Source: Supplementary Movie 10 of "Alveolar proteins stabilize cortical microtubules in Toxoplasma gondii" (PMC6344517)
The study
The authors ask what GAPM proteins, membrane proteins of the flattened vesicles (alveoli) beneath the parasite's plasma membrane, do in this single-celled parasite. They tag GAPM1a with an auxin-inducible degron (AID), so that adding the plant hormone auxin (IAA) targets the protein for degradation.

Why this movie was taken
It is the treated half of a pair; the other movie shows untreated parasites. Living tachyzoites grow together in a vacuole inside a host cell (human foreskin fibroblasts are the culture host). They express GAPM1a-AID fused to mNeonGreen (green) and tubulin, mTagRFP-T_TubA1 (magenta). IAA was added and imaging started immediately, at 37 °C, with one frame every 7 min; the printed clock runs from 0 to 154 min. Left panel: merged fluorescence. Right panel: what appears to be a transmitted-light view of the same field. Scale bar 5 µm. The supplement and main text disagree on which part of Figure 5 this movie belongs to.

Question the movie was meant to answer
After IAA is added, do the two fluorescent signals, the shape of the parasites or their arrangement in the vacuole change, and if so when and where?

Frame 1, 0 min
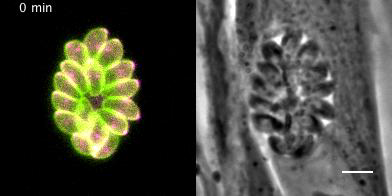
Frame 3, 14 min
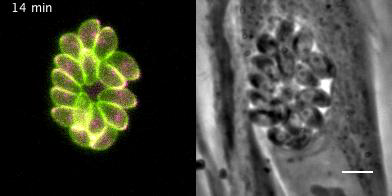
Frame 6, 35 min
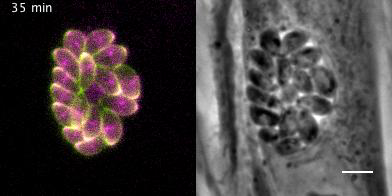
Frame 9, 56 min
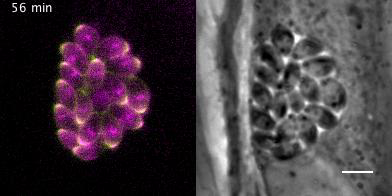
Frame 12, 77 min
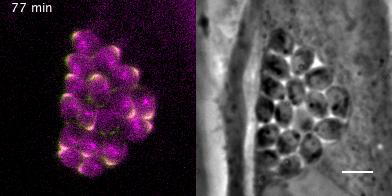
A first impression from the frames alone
GAPM1a and flank tubulin retreat from the rear toward the apex, with GAPM1a falling first. Seen: the GAPM1a signal is at least halved by 35 min while flank tubulin still looks intact. Apical GAPM1a arcs then shorten between 42 and 56 min, and tubulin flank lines shorten from about 49 min. Degradation from a diffusible ligase need not create a front, so the directional retreat needs explaining. Inference: microtubules may need a threshold density of GAPM1a and shrink from their free distal ends once it is crossed. Alternatively, microtubule-bound GAPM1a may be protected, so that each protein holds the other in a mutually stabilising pair.

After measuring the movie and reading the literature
Alveolar protein fades everywhere, slowest at the apex
In the few parasite flanks that could be traced, this membrane-skeleton protein faded along the whole cell when its destruction was triggered, only more slowly near the front tip, so the apparent retreat is better described as a gradient than as a moving edge; a matching retreat of the microtubules was not established.

Toxoplasma tachyzoites carry GAPM1a in flattened vesicles beneath the plasma membrane, and 22 microtubules run from the apical ring over about two thirds of the cell. The first reader saw both proteins retreat to the apex after auxin, GAPM1a first, and proposed a front or mutual protection.

Three needed tests are missing. Tubulin cannot be timed reliably in the main movie; frames are 7 min apart; and partial doses or independent microtubule disruption would need new experiments.

The polarised loss is real. In 5 of 5 traced flanks, from 2 of 2 treated movies, the apex keeps about half its green at 63 min while the rear keeps at most about a fifth. Two of 2 untreated flanks in Movie 7 show no apical excess. Whole-vacuole green falls early while tubulin signal does not.

A slow moving edge is not supported. In 2 of 2 Movie 8 flanks every position falls by 35 min, at rates graded 3-4 fold, and the graded-rate model beats both moving-onset models; the same fit recognised 10 of 10 synthetic sweeps. Some data go the other way. One flank's apex barely fades for 14 min, one of three main flanks loses its rear first, and an earlier unbounded fit preferred a retained apical pool in one flank. Both modelled flanks belong to one vacuole. I put graded loss without a slow front at about 75%.

Tubulin retreat is not established. In 2 of 2 Movie 8 flanks tubulin covers no smaller fraction of the flank by 63-70 min, while the flank shortens by about a third, and its late weakening is fastest in mid-flank. In the main movie, however, rear tubulin falls in 2 of 3 flanks that do not shorten; haze and endpoint error are uncontrolled there. Distal shrinkage therefore remains possible but unshown.

The nearest paper is the source itself. It states that depletion is non-uniform, that signal stays at both ends, perhaps through poor proteasome access or a hidden tag, and that GAPM1a persists along microtubules, mainly apically. Figures 2f and 4a,d show this, and Fig. 4c,e shows microtubule gaps and loss later. It has no axial time course. What remains is small: strong protection in about the front fifth, against about 70% tubulin coverage, suggests that microtubule binding is not the only protector (inference). The cause is untested. A distal-loss precedent exists in trxl1 mutants under detergent, a different setting.

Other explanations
1. Uniform loss plus a fixed apical pool: second of five in 2 of 2 flanks (AICc 520, 458), favoured in A by the unbounded fit. The apical signal itself keeps falling, to 0.39-0.48 by 63-70 min. About 15%; it also has no front.
2. Slow rear-to-apex front: for, flank B's apical lag and flank R's early rear loss; against, worse fits in 2 of 2 flanks, mixed order in the main flanks and basal spots that persist. About 7%. A sweep too fast for 7-min frames is untested.
3. Microtubules shrink from distal ends below a GAPM1a threshold: for, rear-sixth tubulin falls in 2 of 3 main flanks at 35-63 min; against, coverage does not shrink in 2 of 2 Movie 8 flanks and loss is fastest in mid-flank, and Fig. 4a,e shows long arrays with gaps at 2 h. About 12%; single microtubules are not resolved.
4. Microtubule-bound GAPM1a is protected: for, Fig. 4a,d shows GAPM1a along microtubule paths. Against microtubules as sole protector, strong retention is in the front fifth while tubulin covers about 70%. About 35% as a contributor; mutual stabilisation untested.
5. Bleaching or focus: no apical excess in 2 of 2 control flanks. About 3%.
6. Cell shortening makes tubulin lines look shorter: fits Movie 8 (49 to 33 px), not the three main flanks, which keep their length. About 50% as a main contributor.
(1, 2 and 5 compete with the best explanation; 3, 4 and 6 concern tubulin or cause and can coexist.)

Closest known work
Nearest: PMC6344517 (opened; the source). Same protein, axial non-uniformity, apical and basal retention, microtubule-path persistence, later microtubule defects. Left as new: only the time-resolved grading (2 flanks) and the failure of front models.
PMC8144581 (opened by keyword): trxl1 knockout under detergent has much shorter cortical microtubules, normal near the apex; a distal-loss precedent by extraction, not GAPM loss.
PMC7228768 (opened by keyword): AC9/AC10 depletion disorganises subpellicular microtubules; no axial GAPM kinetics in the passages read.
PMC12421850 (opened by keyword): microtubules and membrane skeleton assemble co-dependently in daughters; not mature-cell depletion.
PMC4742064 (not opened; abstract): GAPs and GAPMs in inner membrane complex formation.
Five searches returned no paper describing a GAPM degradation front.

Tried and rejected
The first model comparison favoured uniform loss plus retained pool in flank A (387 vs 401) and nearly tied in B (358 vs 356). A refit showed negative, unphysical pools, so I bounded them, added a common lag and synthetic controls, and graded rate then won in 2 of 2. The correlation of retained fraction with tubulin is discarded for the same reason. The synthetic controls used noise of 6 grey levels, below the real misfit of 8-11, and sweeps of 15 and 30 min only. Flank B at 70 min was excluded because the trace lost the apex. The rear sixth of each flank was left out of the a check fits. Main flank R's apical end reads low at 28-35 min (0.62, 0.61), probably a misplaced endpoint. Movie 7 clips in green early (501 px at 0 min), so its bleaching is understated. One lone neighbour cell in Movie 8 loses green more slowly (86 to 45 by 56 min) and was not modelled, so rates vary between cells. Red was split as about 0.52 x green plus blue (R2 0.95).

